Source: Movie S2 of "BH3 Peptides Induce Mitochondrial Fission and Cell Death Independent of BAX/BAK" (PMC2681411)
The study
The authors treat cultured mouse embryonic fibroblasts (MEFs), wild-type or lacking the pro-apoptotic proteins BAX and BAK, with short peptides from the BH3 domains of BH3-only proteins, and examine cell survival, cytochrome c, mitochondrial membrane potential and mitochondrial shape.

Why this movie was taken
It is the wild-type reference under normal culture conditions, with no peptide mentioned, to be compared with a similar movie of BAX/BAK-deficient MEFs. Mitochondria are labelled with the dye MitoTracker Red (CMXRos, 50 nM in the paper's related experiments), shown in red. Single panel, live imaging; the methods describe a spinning disc confocal with a 100× objective in a heated CO2 chamber. The file has 10 frames. No clock or scale bar is visible in the frames supplied; the frame interval is not stated for this movie (related time-lapse figures used 1 min intervals, but it is unsure that this applies here).

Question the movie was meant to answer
What do mitochondria look like in wild-type MEFs in normal culture, and how, if at all, do they move or change shape over time?

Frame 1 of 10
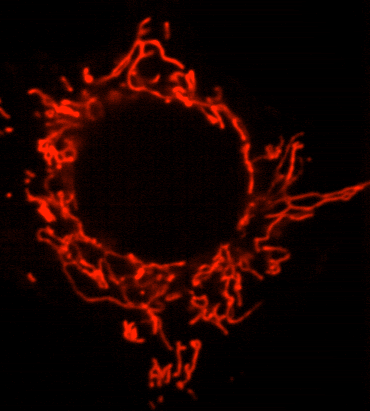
This wild-type fibroblast keeps its mitochondria as a mostly tubular, partly connected network wrapped around the nucleus, the large unlabelled area at the cell's centre. Long threads follow the nuclear edge, branch and close into loops, and a bundle of thin tubules runs outward, probably along microtubules into a cell extension. Shorter rods and compact clumps lie among them, mainly on the opposite flank and toward the periphery. Some may be separate organelles, others tubules crossing this thin optical section.

In mammalian cells generally, mitofusins and OPA1 fuse mitochondria while DRP1 divides them, and motors move them along the cytoskeleton. BAX, largely cytosolic in healthy cells, and BAK, in the outer mitochondrial membrane, permeabilise that membrane during apoptosis, and other work also links them to mitochondrial shape in healthy cells. Both are present here, so this untreated cell sets the baseline for shape and movement against which BAX/BAK-deficient cells can be judged.

MitoTracker Red enters mitochondria driven by their membrane potential, so strong labelling with little diffuse cytoplasmic signal suggests they were energised when loaded. Because the dye then binds proteins, it is a poor gauge of later potential. The network shows no wholesale fragmentation or swelling; whether it is moving or remodelling, one frame cannot tell.

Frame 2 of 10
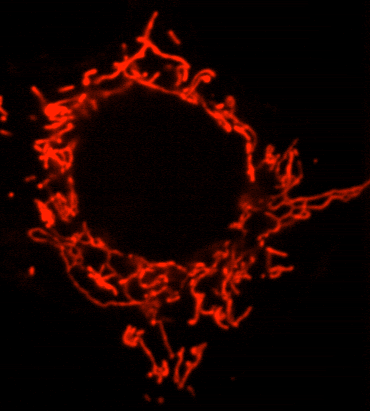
The network is being rearranged locally while its overall plan holds: the perinuclear ring, the long outer loop and the bundle in the cell extension are all still recognisable. At one end of the nucleus, the arched tubules have drawn into a sharper Y-shaped junction with a longer outward arm. Nearby, a hooked tubule with a rounded tip now projects from the strand hugging the nucleus, where there was a compact cluster. Pulling by kinesin or dynein on microtubules, together with the tubules' own flexibility, probably drives this reshaping.

Beyond the outer loop, a thin tubule now seems to join two clusters that looked separate. It may be a tubule drawn out of one cluster, possibly followed by fusion, or one that has tilted into this optical section; without evidence of shared contents, fusion is unproven. The strand beside the extension ends earlier than before, next to a blurred patch, so it may have left focus rather than divided. Most mitochondria stay tubular, so motion here comes without general fragmentation.

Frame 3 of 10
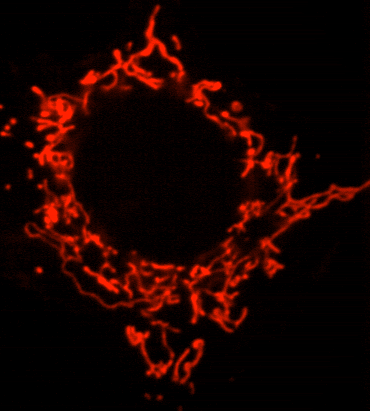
The mitochondria keep remodelling locally, and the clearest change is in the strand along the nuclear edge below the Y-shaped junction. It formerly ran on to the hooked tubule; now it stops short in a forked end, leaving a gap, while the hook has folded into a compact bend. DRP1-driven fission followed by recoil of both ends would produce this, but faint haze near the gap means the middle may simply have dipped out of focus.

Elsewhere, contacts appear to be gained. The thin thread beyond the outer loop now meets the cluster beside it. Near the cell extension, a cluster that a thin arm already tied to the nuclear-edge strand now also has a bridge to an upright tubule on its outer side, and the older arm has thickened; the new contacts could be fusion or mere overlap. On the opposite flank, a dense clump has loosened into separate tubules and ring-like profiles, while more small round mitochondria lie outside it, possibly fragments or tubules seen end-on.

The long loop and extension bundle persist, so this looks like balanced turnover rather than general fragmentation.

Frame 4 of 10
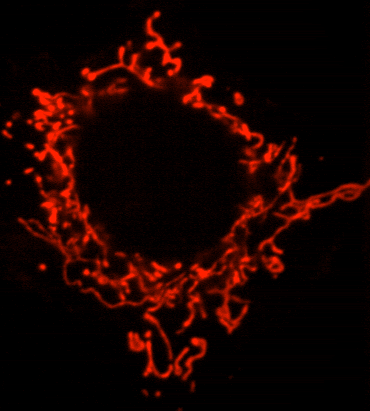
The network may be dividing in two places. The long outer loop, unbroken until now, has come apart on the flank opposite the cell extension: two tips lie almost side by side where one tubule ran. DRP1-driven fission is plausible, though the cut was not captured and a tilted stretch could look alike. At the Y-shaped junction, the left arm, which ran unbroken into the strand over the nucleus, is now two rounded stubs facing each other. Weak signal remains between them, so the link may be cut, drawn thin or only out of focus. The right arm has curled into a hook with a rounded tip, and the earlier gap from the strand beside the nucleus persists. That strand is itself interrupted nearer the extension, where its end curls back from blurred pieces.

Elsewhere, tubules lengthen or join. Beyond the outer loop, the thin thread and its cluster have opened into a smoother, U-shaped tubule whose upper end now reaches the perinuclear network; this may be fusion or only contact. On the opposite flank, a smaller rounded loop has been drawn outward to a point, probably by a motor pulling its tip, and in the clump above it ring-like profiles have given way to short rods and dots, perhaps by fission or tilting. The extension bundle persists.

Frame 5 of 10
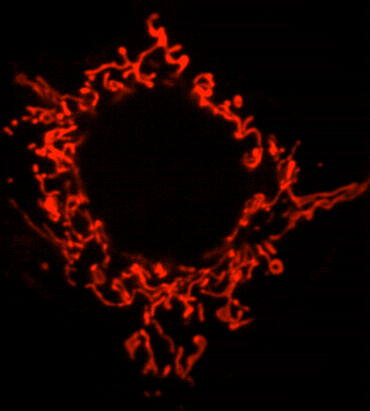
The network favours reconnection at the Y-shaped junction: the two facing stubs are replaced by one continuous arm running into the strand over the nucleus. Because the gap closed within one interval, either mitofusins and OPA1 rejoined separated ends, or the link was never cut and had only thinned or left focus.

Elsewhere, connections are lost. The break in the long outer loop has widened into a clear gap with no signal between its ends. Separation of the two ends by fission and recoil is now more likely, although a steeply tilted middle could still be hidden. The U-shaped tubule has come apart into two limbs with a short piece between them, which also fits DRP1-driven fission or tilting.

Mitochondria are also curling and stretching. The strand along the nucleus ends in a coil, and a compact body near the extension has become a clear ring, perhaps a tubule closed on itself. On the opposite flank, the pointed loop has given way to a long thread reaching outward, so it was probably a folded tubule pulled straight. The dense clump above it has opened into tubules reaching outward, so some of its dots were probably tubules seen end-on. Gains and losses still look roughly balanced.

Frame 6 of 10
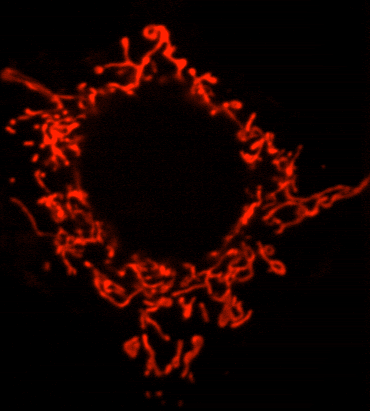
The network is swapping connections again, most clearly at the Y-shaped junction. Its lower limb, which ended in a short fork, now runs on along the nuclear edge, taking the place of a separate hooked piece; end-to-end fusion by mitofusins and OPA1 is plausible. Meanwhile the left arm has lost its contact with the beaded pieces beside it and ends in a rounded bulb, as expected if it was cut and recoiled. The outward arm's tip has curled into a coil, and a side branch has lengthened, probably pulled by a motor.

The ring near the extension is now an elongated loop with a tail reaching a neighbouring rod, which suggests a tubule looped at its end rather than an isolated ring. The short piece left by the U-shaped tubule now meets a separate upright tubule beside it, while the U's own right limb has shortened to a free end. A fragment changing partners would look like this, but so would overlap. The left limb's upper end has separated from a compact body, and the two sides of the broken outer loop lie farther apart.

On the opposite flank, tubules have regathered into a star-like cluster, and a thick process above it has reached outward. Without a general shift toward fragments, this still resembles balanced turnover.

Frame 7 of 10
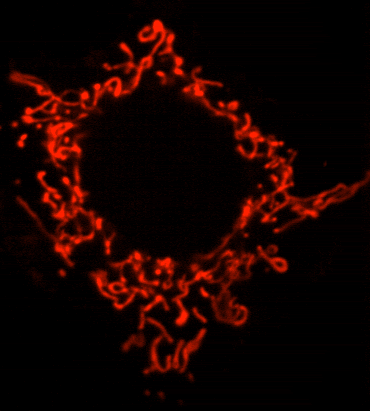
The network changes most below the nucleus, where mitochondria bend, extend and apparently change partners. A short forked mitochondrion has become a club-ended tubule whose narrow end meets the perinuclear network, while the straight tubule that lay above it is no longer distinct. Fusion is plausible, but so is a rotated tubule touching its neighbour. At the Y-shaped junction, the lower limb along the nuclear edge has thrown up an arch, as a tubule would if pushed or pulled along its length. The strand beside the nucleus now runs farther along the nuclear edge, either lengthened or shifted into focus.

Shape is also fluid. The bulb-ended tubule beside the U-shaped one has straightened into a tapered rod, and a thick clump nearby has spread into a dimmer, broad body with a curled rim, probably coiled or overlapping tubules rearranging. The compact body beside the left limb has faded and elongated, more likely tilting out of the section than losing membrane potential, since its neighbours stay well labelled and this dye is retained after loading.

On the opposite flank, the star-like cluster has reopened into loops and the thick process has pulled back slightly, so this clustering was reversible. The extension bundle persists.

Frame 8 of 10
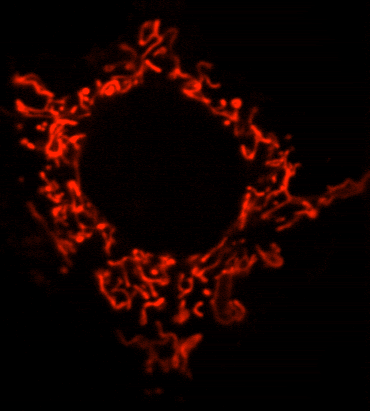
The network is reworked most on the flank opposite the cell extension, where a loop that linked the thick outward process to the perinuclear tubules has disappeared, leaving short rods and dots. Fission may contribute, but so could tubules pulling apart or tilting. The process now resolves into two kinked strands lying side by side, so it was probably a bundle of thin tubules rather than one swollen mitochondrion. Two round-ended prongs beneath it have drawn together at a single thick tip, by contact or fusion, and the clump beside them has unfolded into an elongated loop.

Below the nucleus, the broad, dim body has stretched into a hose-like form about three times as wide as an ordinary tubule, with brighter edges and a dim interior. It could be a swollen mitochondrion, but thin tubules lying side by side and slightly out of focus would look the same.

Bending is just as marked elsewhere: an arched tubule by the nucleus has wound into a compact coil, while the coil on the Y-shaped junction's outward arm has opened. The U-shaped tubule's remains now form a blurred, branched group with a wavy thread, so focus limits any claim of fusion there. The extension bundle persists but looks less continuous. Tubules still predominate, without wholesale fragmentation.

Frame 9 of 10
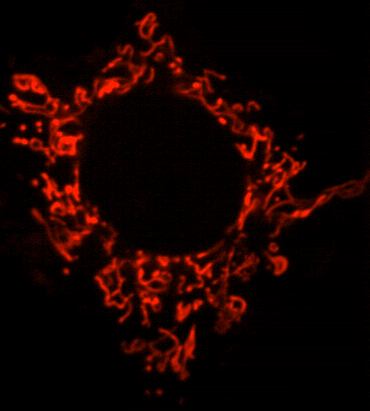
The network keeps folding and reopening, most clearly on the flank opposite the cell extension. The two strands of the outward process have spread into a loop with an inward-curling tubule, supporting the view that it is a bundle of thin tubules. The elongated loop beside it has become a compact, angular ring nearer the nucleus, perhaps drawn in by dynein or simply folded. A short beaded rod outside now appears linked to the inner tubules through a small ring and thin thread; fusion is possible, as is a tubule tilting into focus.

Below the nucleus, the hose-like body has broken up into a dim mass with a separate curled tubule at its edge. This favours tangled, partly out-of-focus tubules over one swollen mitochondrion, without excluding collapse of a swollen one.

The coil along the nucleus has become a dense clump with longer strands trailing from it, and the Y-shaped junction's outward arm has closed into a loop again, so coiling is reversible. The extension bundle is dim but continuous again and meets a mitochondrion at its base, so last interval's apparent breaks were probably a focus effect or brief separation. Some dots persist, but tubules still predominate.

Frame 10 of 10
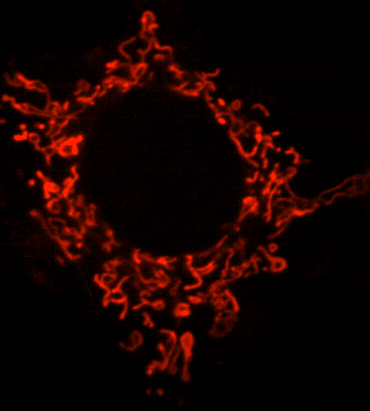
The network ends the movie still unfolding and refolding. On the flank opposite the cell extension, the outward process has opened from a closed loop into separate strands reaching farther out, so the loop was probably tubules in contact rather than a sealed ring. The long arc beside the compact ring has given way to short parallel strands, by fission or tilting, while the ring itself persists. The dense clump along the nucleus has loosened into thinner tubules, and the Y-shaped junction's looped arm has narrowed into a hairpin.

Across the nucleus, a hooked mitochondrion has opened into a longer strand along the nuclear edge. Below it, a tapered body has become a tailed ring, probably a tubule folded back on itself.

Over ten frames, mitochondria in this wild-type cell stay mainly tubular while bending, coiling and exchanging apparent contacts. They do not fragment wholesale, but long threads are fewer, tubules are more curved, and free ends per length of tubule are roughly a quarter to a third more numerous than at the start. Fading and focus may add to that count. Individual fusions and fissions remain unproven in one optical section, and this cell alone cannot show what BAX and BAK contribute.

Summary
This wild-type fibroblast keeps its mitochondria around the nucleus as a partly connected population of tubules, with a bundle running into a cell extension. In mammalian cells generally, motors and the cytoskeleton move and bend such tubules, while mitofusins, OPA1 and DRP1 set their connectivity. The frame interval is not stated, so times are frame numbers. In frame 1, long threads follow the nuclear edge and an outer loop. By frame 3, the arched tubules have become a Y-shaped junction and the nuclear-edge strand is interrupted. In frame 4, the outer loop breaks and a gap appears at the junction; by frame 5 the junction's gap has closed, whereas the loop's has widened. By frame 6, the junction's arm has coiled and a thick process reaches outward; by frame 8 that process resolves into strands. Below the nucleus, a wide, hose-like body forms by frame 8 and breaks up by frame 9. Frame 10 still shows mainly tubules, but more are short, curled or ringed than in frame 1: there is no wholesale fragmentation, but probably a modest loss of long threads.

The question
The movie answers the question partly. Mitochondria in this untreated wild-type cell are mostly branched or unbranched tubules, with some rods, rings and dots (frames 1, 3 and 10). They change shape at every interval by bending, coiling, extending and gaining or losing apparent contacts, most clearly in frames 3–6 and 8–10, while their perinuclear layout and extension bundle persist. Mostly this is local reshaping rather than long-range transport. The movie does not give speeds or rates, because interval and scale are missing, and one optical section cannot prove fusion or fission. The best candidate for fission is the outer loop, whose dark gap persists after frame 5 apart from a barely detectable thread in frame 10. The companion movie of one BAX/BAK-deficient cell also shows mobile, branching tubules around the nucleus. One cell of each kind cannot establish what is typical, or show the role of BAX and BAK.

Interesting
1. Long threads become fewer while curled and short forms increase (frames 1, 6, 10). Free ends per length of tubule rise by roughly a quarter to a third, but total signal also falls by about 18%, and fading or lost focus raises this count. Normal fluctuation, tilting and mild light stress are all possible; in other cells, strong illumination of this dye damages mitochondria (PMC6009383). Confidence is moderate for the shift, low for its cause. Test: measure tubule length in three-dimensional stacks at several light doses, using a matrix-targeted fluorescent protein.

2. Tubules often form coils, tailed rings and bulb-ended hooks (frames 6, 8, 10). In Xenopus melanocytes, ringed mitochondria are among the usual shapes, actin and vimentin filaments increase bending, and partial loss of microtubules slows shape changes (PMC10008531). Rings here therefore need not mean stress, and folded tubules can look alike. Confidence is high for the shapes, low for closed rings. Test: super-resolution stacks or electron tomography, with antioxidant, nocodazole or latrunculin treatment.

3. The extension bundle is the steadiest region: its pattern matches from one frame to the next better (mean correlation 0.82) than in seven other regions (0.60–0.74). Aligned microtubules may constrain it, or the narrow extension may simply confine it. Its signal also falls by nearly half, while that of the opposite flank changes little, so the section has probably shifted or tilted; this dye cannot show whether potential fell. Confidence is moderate that it is steadier, partly because a straight bundle correlates easily, and low for the mechanism. Test: image labelled microtubules alongside, depolymerise them, and track photoactivated matrix protein to compare mixing in the two regions.

